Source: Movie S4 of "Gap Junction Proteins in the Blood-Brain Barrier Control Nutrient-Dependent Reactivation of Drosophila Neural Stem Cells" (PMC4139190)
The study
The authors ask how feeding signals reach quiescent neural stem cells in the young Drosophila larval brain, and test the part played by the blood-brain barrier (BBB) glia, a flat cell layer enveloping the brain.

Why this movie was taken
To record calcium in the BBB glia under starvation (food without essential amino acids). The larva is alive, about 7 h after hatching, of control genotype (FM7, Dfd GMR YFP/Y; moody-GAL4, UAS-mCD8-RFP, UAS-GCaMP3). Green: GCaMP3, a calcium sensor expressed in BBB glia, brighter when calcium rises. Red: mCD8-RFP, membrane marker driven by the same driver. Single view, both channels merged, one confocal plane, 40× oil objective, anterior to the left. The larva is immobilised in oil under a coverslip but can still move, shifting the focal plane. About 21 min in total; 1 s of movie is 70 s of real time. No clock or scale bar visible in the supplied frames.

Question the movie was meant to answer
How does calcium signal in the BBB glia behave over time and across the tissue in a starved larva?

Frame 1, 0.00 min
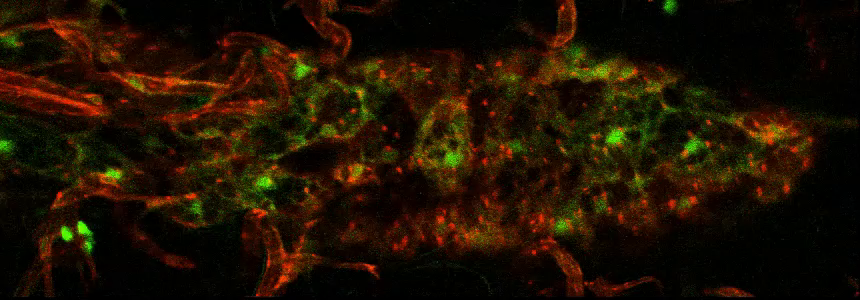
The film looks down on the living ventral nerve cord of a starved larva, tapering to its posterior tip, with paired nerves leaving its sides. The moody-driven glia are subperineurial cells: few, very large and flat, sealed by septate junctions into a barrier between hemolymph and neurons. mCD8-RFP outlines their membranes over the cord and along the nerves, where they form tube-like sheaths. From other work, dietary amino acids trigger a fat-body signal, and barrier glia respond by releasing insulin-like peptides that wake quiescent neural stem cells beneath. Without essential amino acids that wake-up fails, so the film asks what calcium does in the glia when the nutritional drive is missing: whether cells fire alone, fire together or stay quiet.

At this moment GCaMP3 is patchy, with a dim mesh around dark, rounded gaps, probably underlying cell bodies, and scattered compact bright spots. No one level spans the sheet. The spots may be thicker, perinuclear cytoplasm or cells with raised calcium, and the balancer's YFP could account for some, especially anteriorly. A single optical plane also cuts this curved layer unevenly. One frame therefore gives a baseline, not activity: calcium signalling would appear as GCaMP3 rising and falling without matching changes in RFP.

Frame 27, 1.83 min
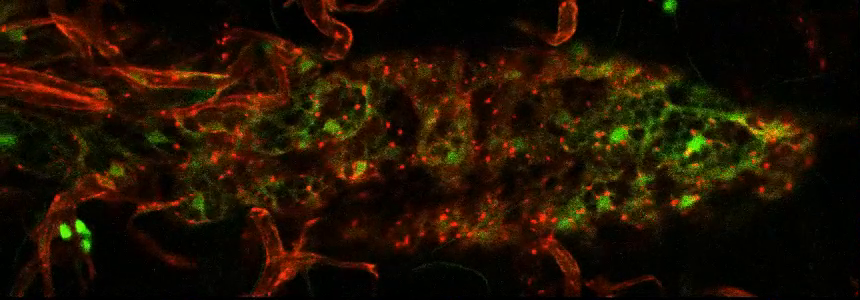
The starved barrier glia are not silent, and their calcium rises are local. The sharpest is in the sheath of an anterior nerve, where one glial cell, probably subperineurial, fires: GCaMP3 climbs nearly threefold along the cell and its compact spot by 0.84 min and is back near its starting level by about 1.2 min. RFP and the sheath's outline hold steady, so this is calcium rather than focus. Release from internal stores, soon pumped back, would give such a pulse.

Near the posterior tip, GCaMP3 swells repeatedly through the mesh and spots, peaking near 0.6 and 1.2 min, dipping by 1.5 min and climbing again by half at 1.83 min. RFP there changes by only about a tenth and the mesh keeps its shape, so these rises are probably real. Glia along the cord's side join the latest one, which suggests that several neighbouring cells share it.

The anterior mesh is brightest early and then dims, but membrane detail changes there, so focus may contribute. The very bright bodies beside another anterior nerve hardly change, making them poor candidates for calcium activity. No rise crosses the whole sheet.

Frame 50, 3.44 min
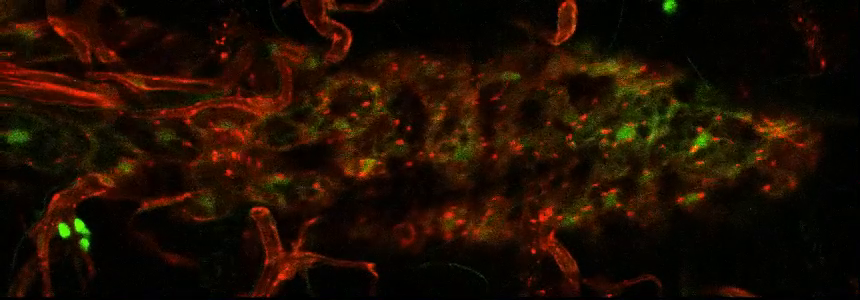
One mid-cord patch of the barrier, probably a single subperineurial glial cell, fires a strong, brief calcium transient. GCaMP3 more than doubles throughout its mesh in one step at 2.11 min and is near baseline by 2.39 min. RFP hardly changes, the patch has abrupt edges, and the tissue just ahead of and behind it stays level, which argues against a focal shift. The cell's compact spot flares with the mesh, fitting thicker cytoplasm around, or including, the nucleus. Calcium probably leaves the endoplasmic reticulum through IP3 receptors and is pumped back, though entry from outside is possible.

The posterior glia complete their own rise just before: GCaMP3 peaks at 1.90 min in the mesh and falls by more than a third by 2.11 min against steady RFP. The anterior part of the barrier follows separately. A ring-like patch in the front half gains about 40% at 2.67 to 2.74 min and is back by about 2.95 min, and the glial cell in the anterior nerve sheath pulses near 2.4 min and again at about 2.7 to 2.95 min with little change in RFP. Different regions therefore fire in turn, and no rise spans the sheet.

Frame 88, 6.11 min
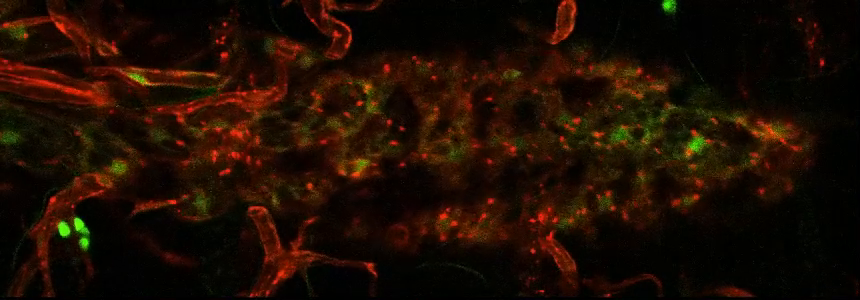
The starved barrier glia show calcium rises shared by neighbouring regions. The posterior glia rise first, with the glia along the cord's side: GCaMP3 gains about half by 3.79 min and falls by about 4.2 min. The cord slides during the last part of that fall, but the signal is still low once RFP puncta regain their places, so the decline is probably real.

At 4.49 to 4.57 min the front-half patch and the mid-cord patch that fired earlier each gain about 40%, and the mesh farther forward and the anterior nerve-sheath cell brighten with them. The cord has just slid back, yet RFP is level and its pattern matches the frames before the slide and those after 4.7 min, when GCaMP3 has dropped again. A shared calcium rise is therefore likelier than refocusing. The posterior spot and mesh near the tip do not join it. A common trigger in the front half, or coupling between adjacent glia, could produce this.

The sheath cell also pulses around 4.0 min and at 6.04 min, about twofold, with its outline unchanged. Otherwise the sheet stays low from 5 to 6 min.

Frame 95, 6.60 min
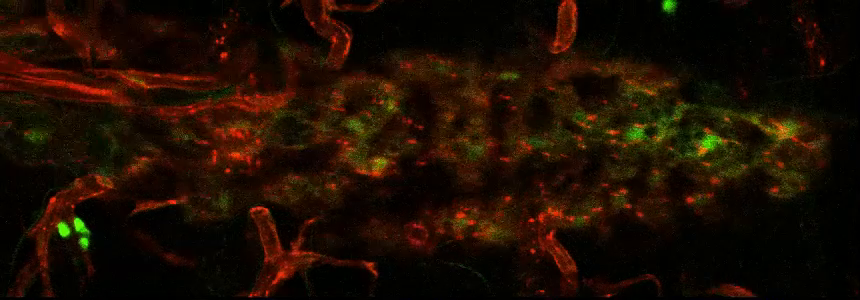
The posterior glia make another modest calcium rise. GCaMP3 in the mesh near the tip gains about a quarter between 6.11 and 6.25 min, before the cord moves and with RFP steady, and it remains raised at 6.53 min. Glia along the cord's side brighten with it at 6.25 min, though they soon ease, and the mesh just ahead, toward the mid-cord, follows by about 6.4 min. The posterior cells and their neighbours thus seem to act as a loose group. The later part is less secure, because the cord slides backward from about 6.4 min and RFP outlines at its tip change by 6.60 min.

The glial cell in the anterior nerve sheath is clearing the calcium of a pulse that has just peaked. Its GCaMP3 fades step by step to about half by 6.60 min, while the sheath's outline stays sharp until 6.53 min. Pumps are probably returning calcium to stores over about half a minute. The front-half patch changes little, rising slightly by 6.25 min and then holding, so no rise spans the cord.

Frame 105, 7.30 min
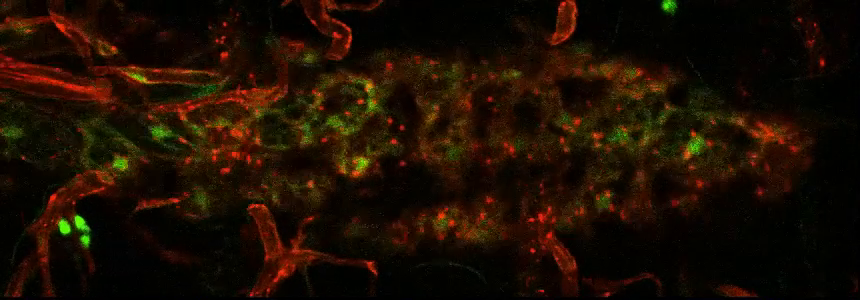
Glia in the front half of the cord produce a clear local calcium transient. GCaMP3 in a ring-like patch, one subperineurial cell or a small group, climbs from 6.81 min through mesh and compact spots, peaks at 7.02 to 7.09 min about 70% above its start, and partly fades by 7.30 min. The cord has slid backward but holds that position meanwhile, and RFP stays nearly level, so the rise is probably real. It builds over several frames and clears more slowly than the mid-cord cell did, suggesting prolonged release or slower removal.

Neighbours take part. The mesh farther forward rises from about 6.7 min by roughly half and peaks near 7.2 min, slightly after the patch, while the glial cell in the anterior nerve sheath doubles its GCaMP3 by 6.88 to 6.95 min with an unchanged outline and pulses on. These staggered rises could reflect a signal passed between adjacent glia or a common trigger reaching them at different times; the frames do not separate the two.

The mid-cord glia gain only slightly, and the posterior glia fall early, partly as membrane detail changes. Activity stays in the front of the cord, with no wave along its length.

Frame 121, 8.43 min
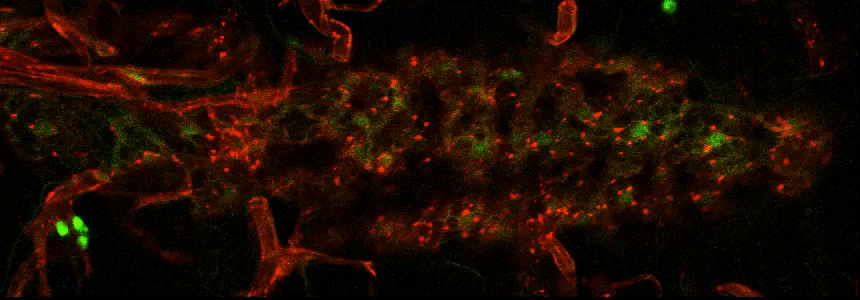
The front-half glia finish clearing their calcium while the posterior glia rise and fall. GCaMP3 in the front patch is still raised at 7.66 min and low by 8.01 min; the mesh farther forward falls with it, and the nerve-sheath cell is back at its resting level by about 7.5 to 7.7 min. RFP puncta keep their arrangement from 7.59 min, so the decline is probably real, and it confirms slow clearance: about a minute from the patch's peak, against seconds in the mid-cord cell. Pumps are probably working against lingering release.

The posterior glia brighten by about half, peaking at 7.59 to 7.66 min through the mesh and several compact spots, then return by about 7.9 min with RFP steady. Glia along the cord's side rise in step, and the mesh just ahead, in the rear mid-cord, gains about a third and falls with them. The rise is thus shared by a group of neighbouring cells rather than confined to one, and it comes as the front group is falling, so the two ends of the cord follow separate courses.

Movement blurs both markers at 7.52 and 8.22 min, and by 8.43 min the cord has slid backward, so the last dimming is not safe evidence of falling calcium.

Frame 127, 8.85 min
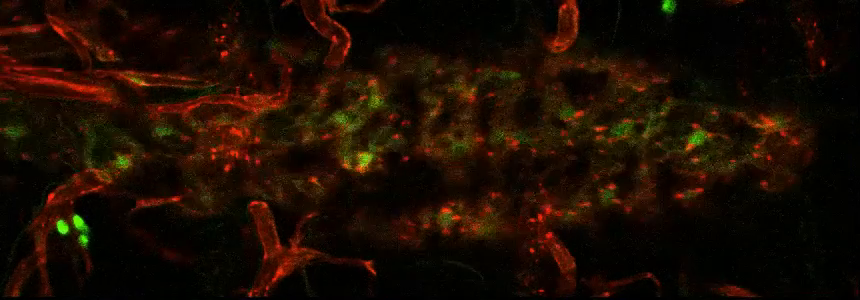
A glial patch in the front half of the cord, probably one cell or a small group, appears to be starting a new local calcium rise. GCaMP3 in its mesh edges up between 8.43 and 8.71 min, when RFP puncta show nearly the same arrangement. The patch then stays bright through the blur at 8.78 min, and by 8.85 min its compact spots stand out strongly. The early gain is small but probably real. The last jump is less secure, because the cord slides forward and RFP puncta rearrange, so thicker cytoplasm may have entered the plane.

If calcium is rising, stores are probably releasing slowly at first, then faster. Mid-cord and posterior glia do not join in: their spots hold fairly steady to 8.71 min, then some dim as focus changes. A spot newly visible farther forward, near a nerve, is equally ambiguous. Activity still looks confined to separate patches under starvation.

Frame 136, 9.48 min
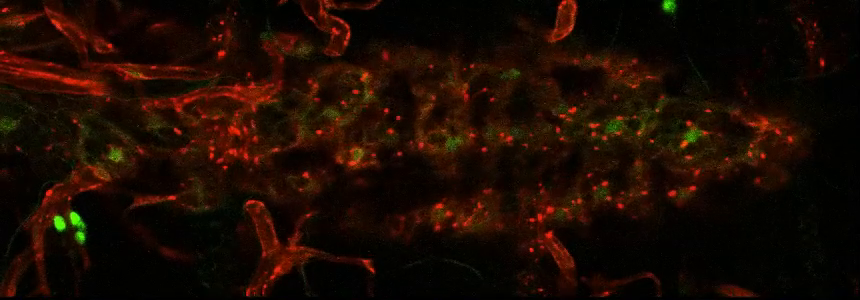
The glial patch in the front half of the cord now clears its calcium, which supports reading its earlier brightening as a real transient. GCaMP3 in its mesh and compact spots is highest at 8.85 min, lower by 9.06 min and about a third down by 9.41 to 9.48 min. RFP around the same dark gap is level and keeps its pattern, apart from a slip near 9.20 min, so most of this fall is probably calcium. Cytosolic calcium stays raised for roughly a minute in all, which suggests pumps working against tapering release. The glial cell in the anterior nerve sheath gives a smaller pulse at 8.99 min, near the patch's maximum, and fades by about 9.3 min.

The decline is not confined to the front. The mid-cord patch, slightly raised until 9.06 min, eases by 9.20 min, and the posterior glia, which brighten modestly at 8.92 to 9.13 min, drop by about a quarter by 9.48 min together with the rear mid-cord. RFP there stays nearly level, though puncta sharpen, so a small focal contribution remains possible. Regions thus peak at slightly different times but come down together, leaving some shared influence possible, without any visible front crossing the sheet.

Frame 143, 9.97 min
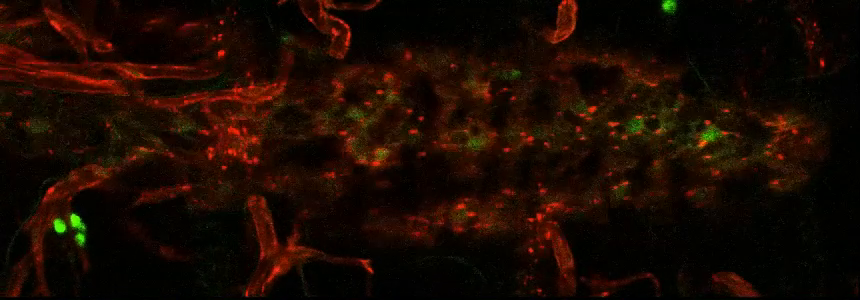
The starved barrier glia are mostly at rest, apart from a weak rise in the posterior glia. The cord holds still until 9.83 min and RFP puncta keep their places, so GCaMP3 can be read here with unusual confidence. In the front half, the glial patch that recently fired stays near baseline: its compact spots flicker slightly, but its mesh does not climb again, and the nerve-sheath cell is quiet too. Their stores may be refilling, or the trigger may simply be absent. Spots that persist in this quiet state probably mark thicker cytoplasm holding more resting sensor.

In the posterior glia, GCaMP3 brightens slightly in the mesh and two compact spots by 9.62 to 9.83 min against steady RFP, fitting another small, local calcium release. The mid-cord glia do not follow.

The cord then slides backward, smearing both markers at 9.90 min. The posterior spots remain bright at 9.97 min, but the plane has changed, so that is not secure evidence of continued release.

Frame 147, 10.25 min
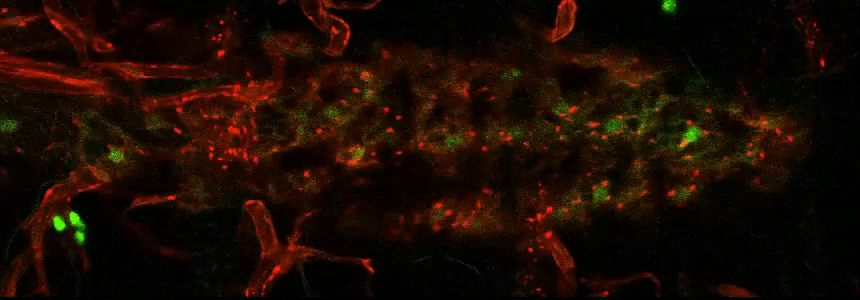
The posterior half of the barrier raises its calcium together. As the cord slides forward again, GCaMP3 in the posterior mesh reaches about a quarter to a third above its 9.76 min level by 10.11 to 10.18 min and is only slightly lower at 10.25 min. The glia along the cord's side and the mesh of the rear mid-cord rise with it, by a similar fraction. The movement clouds the onset, but by 10.25 min the cord is close to its earlier resting position and RFP is level, so refocusing alone is unlikely. Several neighbouring subperineurial cells are therefore probably raised at once. Slow release from stores, nearly balanced by pumps, would give such a plateau, and coupling between adjacent glia or a common local trigger could keep them in step.

The front patch brightens only briefly around 10.11 to 10.18 min, amid blur, and is back by 10.25 min, so that is not a secure transient. A spot near an anterior nerve root emerges as membrane outlines shift. Puncta hugging the spots fit perinuclear cytoplasm, where Golgi and endosomes often gather.

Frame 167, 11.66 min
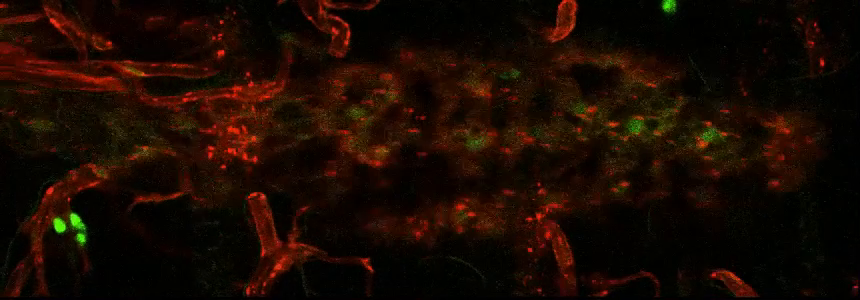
The posterior half of the barrier eases, then raises its calcium again, while the front half stays near rest. GCaMP3 in the posterior mesh falls by 10.46 min. A gain near 10.75 min coincides with a slide of the cord and is not secure. A clearer rise follows while the cord is still: from 11.17 to 11.31 min the forward part of the posterior mesh gains about a quarter, the mesh of the rear mid-cord about a fifth, and the glia along the cord's side slightly less. All begin to ease by 11.45 min. RFP is level and its puncta keep their places, so this is probably real calcium, raised in several neighbouring cells for under half a minute.

The brightest posterior spot changes less than the mesh around it. It may largely be thick perinuclear cytoplasm holding resting sensor. The front patch and anterior mesh show no matching rise, so the two halves of the cord remain out of step.

By 11.66 min the cord slides backward. The brightest spot dims and the spots along the cord's side nearly vanish, but their RFP puncta blur or disappear too, so this is not evidence of falling calcium.

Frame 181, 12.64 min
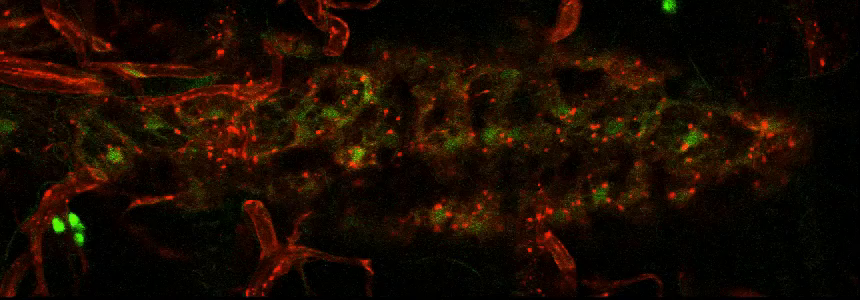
The front-half glia make another local calcium rise, in the patch that fired around 9 min. Its GCaMP3 mesh and central spot are brighter at 12.29 min than at 11.66 min, while the neighbouring RFP puncta and nerve-sheath outlines look similar. By 12.50 min, with the cord back in its resting position, the patch is about 40% above its level near 11.45 min, so most of this gain is probably real. The glial cell in the anterior nerve sheath climbs steadily from about 12.1 min to a maximum at 12.64 min against nearly level RFP, again firing with the front group. Stores in these cells have evidently refilled and can release again after about three minutes.

The mid-cord glia lift only slightly, by about a tenth. At 12.50 min spots also strengthen near an anterior nerve root and along the cord's side, but RFP puncta sharpen over the whole cord and these regions are no brighter than before the slide, so refocusing explains much of that. By 12.64 min the front patch begins to ease, perhaps the start of clearance, while the posterior glia start to brighten.

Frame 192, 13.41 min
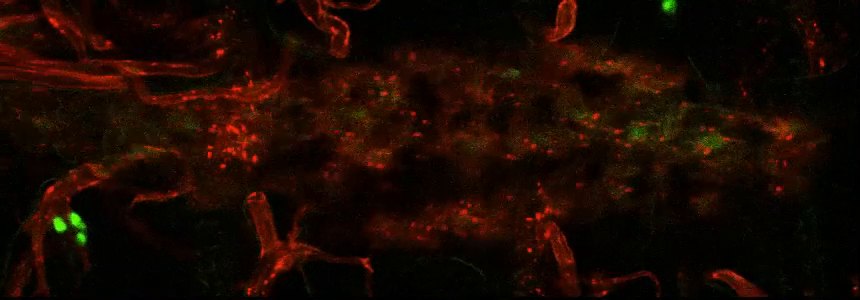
Calcium falls across nearly the whole barrier, the broadest coordinated change so far. While the cord lies still, GCaMP3 drops by roughly a quarter to a third between about 12.7 and 13.27 min in the front patch, both parts of the mid-cord, the posterior mesh and the glia along the cord's side, and somewhat less farther forward. RFP stays level and its puncta keep their places, so neither focus nor slow bleaching explains so quick a loss. Pumps are probably clearing calcium in many cells at once after a shared elevation.

The peaks that precede it are slightly staggered. The front patch is already falling at 12.64 min, whereas the posterior mesh and the spot nearest the tip peak at 12.71 to 12.78 min, the spot by about a quarter, and then fade. With one plane and movement just before, this hints at a front-to-back order but does not establish a travelling signal. My assigning the broad brightening at 12.50 min largely to focus was probably too strict.

By 13.41 min the cord has slid backward and membranes blur, so the further losses are not safe evidence of falling calcium.

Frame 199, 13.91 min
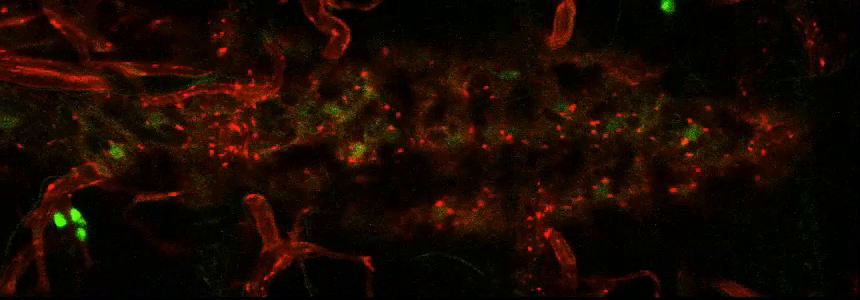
The front patch of barrier glia may be starting another calcium rise, about a minute and a half after its last. GCaMP3 there is weak to 13.63 min, then markedly brighter in its mesh and two compact spots at 13.77 min. The cord slides forward in that step and RFP puncta rearrange and sharpen, so much of the jump could be the barrier returning to focus. From 13.77 to 13.91 min the puncta hold a similar pattern while the mesh and the spot nearer the midline stay bright or gain slightly. That fits modest ongoing store release, but is not decisive.

The spot near the anterior nerve root emerges over the same frames, as its surrounding membrane clears, so shared firing with the front patch is unproven.

In the posterior glia, one bright spot fades between 13.63 and 13.77 min while its neighbour persists. The same shift could explain this. The mid-cord glia show no comparable rise, and nothing travels between regions.

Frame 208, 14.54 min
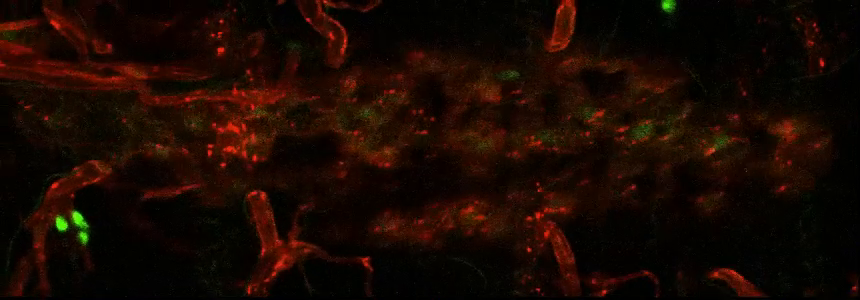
The posterior barrier glia produce another small, local calcium rise. GCaMP3 in the spot nearest the tip climbs by about 40% between 13.91 and 14.12 min and the surrounding mesh gains about a fifth; the neighbouring spot rises as well. The tip spot eases at 14.19 min but stays well above its starting level to 14.40 min. RFP puncta keep their places throughout, so this is probably real calcium. It differs from the brief posterior event near 12.8 min in not clearing promptly, which fits continued slow release nearly balanced by pumps.

The front patch does not build a transient: its mesh and two spots hold roughly level, then soften slightly by 14.33 min in the same steady plane. That makes refocusing the likelier cause of its jump at 13.77 min, although a small plateau of raised calcium remains possible. The spot near the anterior nerve root also stays almost constant, and the mid-cord glia remain quiet, so the posterior rise recruits no distant cells.

From 14.47 min the cord slides backward and the membranes smear. The widespread GCaMP3 loss that follows is therefore not safe evidence of falling calcium.

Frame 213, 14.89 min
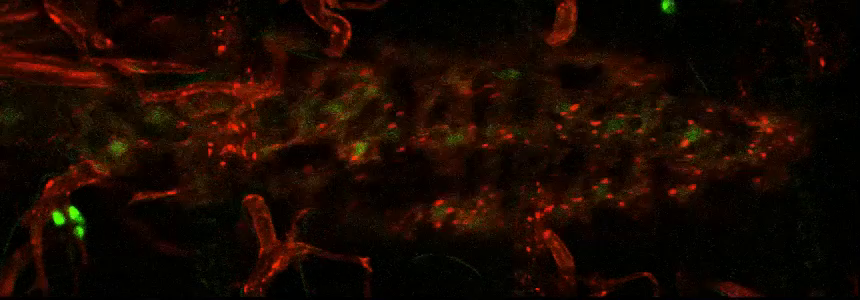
The front patch of barrier glia may be starting another calcium rise, but movement prevents a firm call. Its GCaMP3 stays weak while membranes are smeared to 14.68 min, then at 14.75 min lights the mesh around a dark gap and its compact spots. RFP outlines sharpen across the cord in that same step, so refocusing explains at least part of the jump. By 14.82 min the mesh softens as the plane shifts again, yet the spot nearer the midline brightens and stays bright at 14.89 min. A cell-wide release should lift mesh and spot together, as in the earlier transients, so this split favours thick, probably perinuclear cytoplasm entering the plane, although a small local release could add to it.

A spot near the anterior nerve root and others along the cord's side also emerge as puncta rearrange, so shared firing is unproven. The posterior glia regain their prominent spot without a clear new rise, supporting the view that its loss at 14.47 min was focal.

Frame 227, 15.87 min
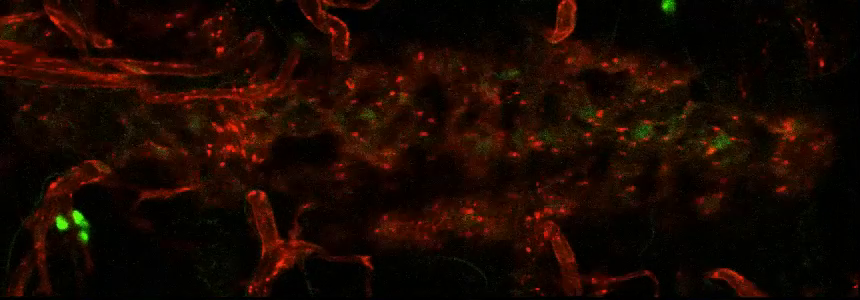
The starved barrier glia stay near rest, with a gentle decline in the front patch and no strong transient anywhere. The front patch's GCaMP3 mesh and midline-side spot are still raised at 15.03 min, then weaken by 15.24 to 15.38 min and stay low. The nearby RFP puncta sharpen and multiply meanwhile, so the membrane is not simply blurring out. That lends some support to a small release around 14.8 min, now being pumped away, although a slight change of depth could also swap thick cytoplasm for thinner membrane.

In the posterior glia, the spot nearest the tip gains slightly by 15.24 min, eases by 15.45 min and then rises by about a third to 15.59 min, between RFP puncta that hold their places and brightness. This fits a small, brief calcium release on top of resting sensor in perinuclear cytoplasm, as earlier in this region; its end is hidden by movement. The mid-cord glia stay quiet, and nothing spreads.

By 15.73 min membranes smear, and by 15.87 min the cord has slid backward, so the loss of the anterior and side spots is not safe evidence of falling calcium.

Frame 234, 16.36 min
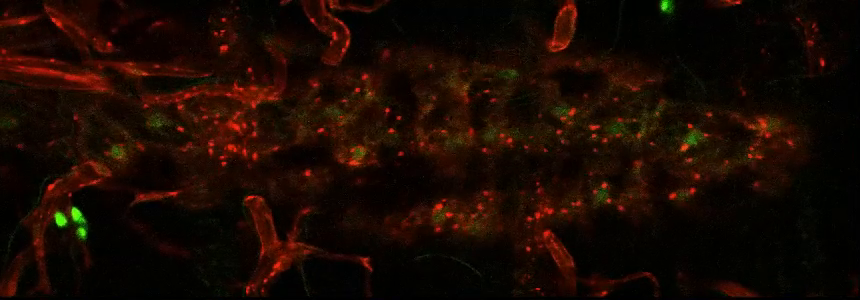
The starved barrier glia stay close to rest: no cell fires a clear transient, and nothing spreads along the cord. Between 15.87 and 16.01 min, when RFP puncta occupy nearly the same places, GCaMP3 in the two prominent posterior spots holds steady, and the front patch's mesh gains only slightly, about as much as flicker. Such constancy again fits resting sensor in thick, probably perinuclear cytoplasm, with pumps matching any leak from stores.

Movement then smears both markers, and by 16.36 min the cord has slid forward. The posterior spot nearer the mid-cord dims from 16.29 min while its neighbour toward the tip stays bright. Different cells could be changing calcium independently, but the shifting plane explains this equally well. Spots near the anterior nerve root, in the front half and along the cord's side emerge together as their RFP puncta sharpen. These are probably glial cells returning to the plane rather than firing in unison, as in earlier slides.

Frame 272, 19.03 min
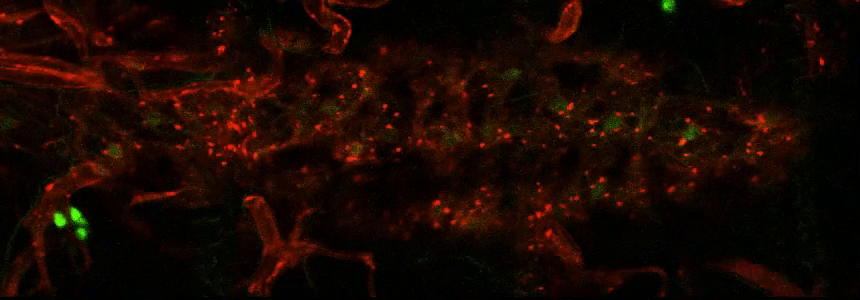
The starved barrier glia stay close to rest for most of these two and a half minutes, broken by two small rises. The mid-cord patch is highest at 16.43 min, about a quarter to a third above its level at 16.9 min, when the cord lies in the same place and RFP is equally bright. A small calcium release, lasting perhaps a quarter of a minute, is likely, although slides on either side hide its start and end.

At 18.47 to 18.61 min the mid-cord patch and the front patch lift together, by about a fifth, and ease again by 18.9 min. The cord shifts a little at that moment and RFP rises slightly, so focus could supply part of this. If it is calcium, adjacent glia share it. The posterior glia do not take part.

The posterior spot nearer the mid-cord reappears by 17.28 min as surrounding RFP puncta sharpen, then persists; its dimming at 16.29 min was therefore probably focal. Persistent spots with a weak mesh fit resting sensor in thick, probably perinuclear cytoplasm, with pumps balancing leak from stores. A front-half spot along the cord's side fades by 17.28 min among similar puncta, perhaps a small calcium decline or a slight change of depth.

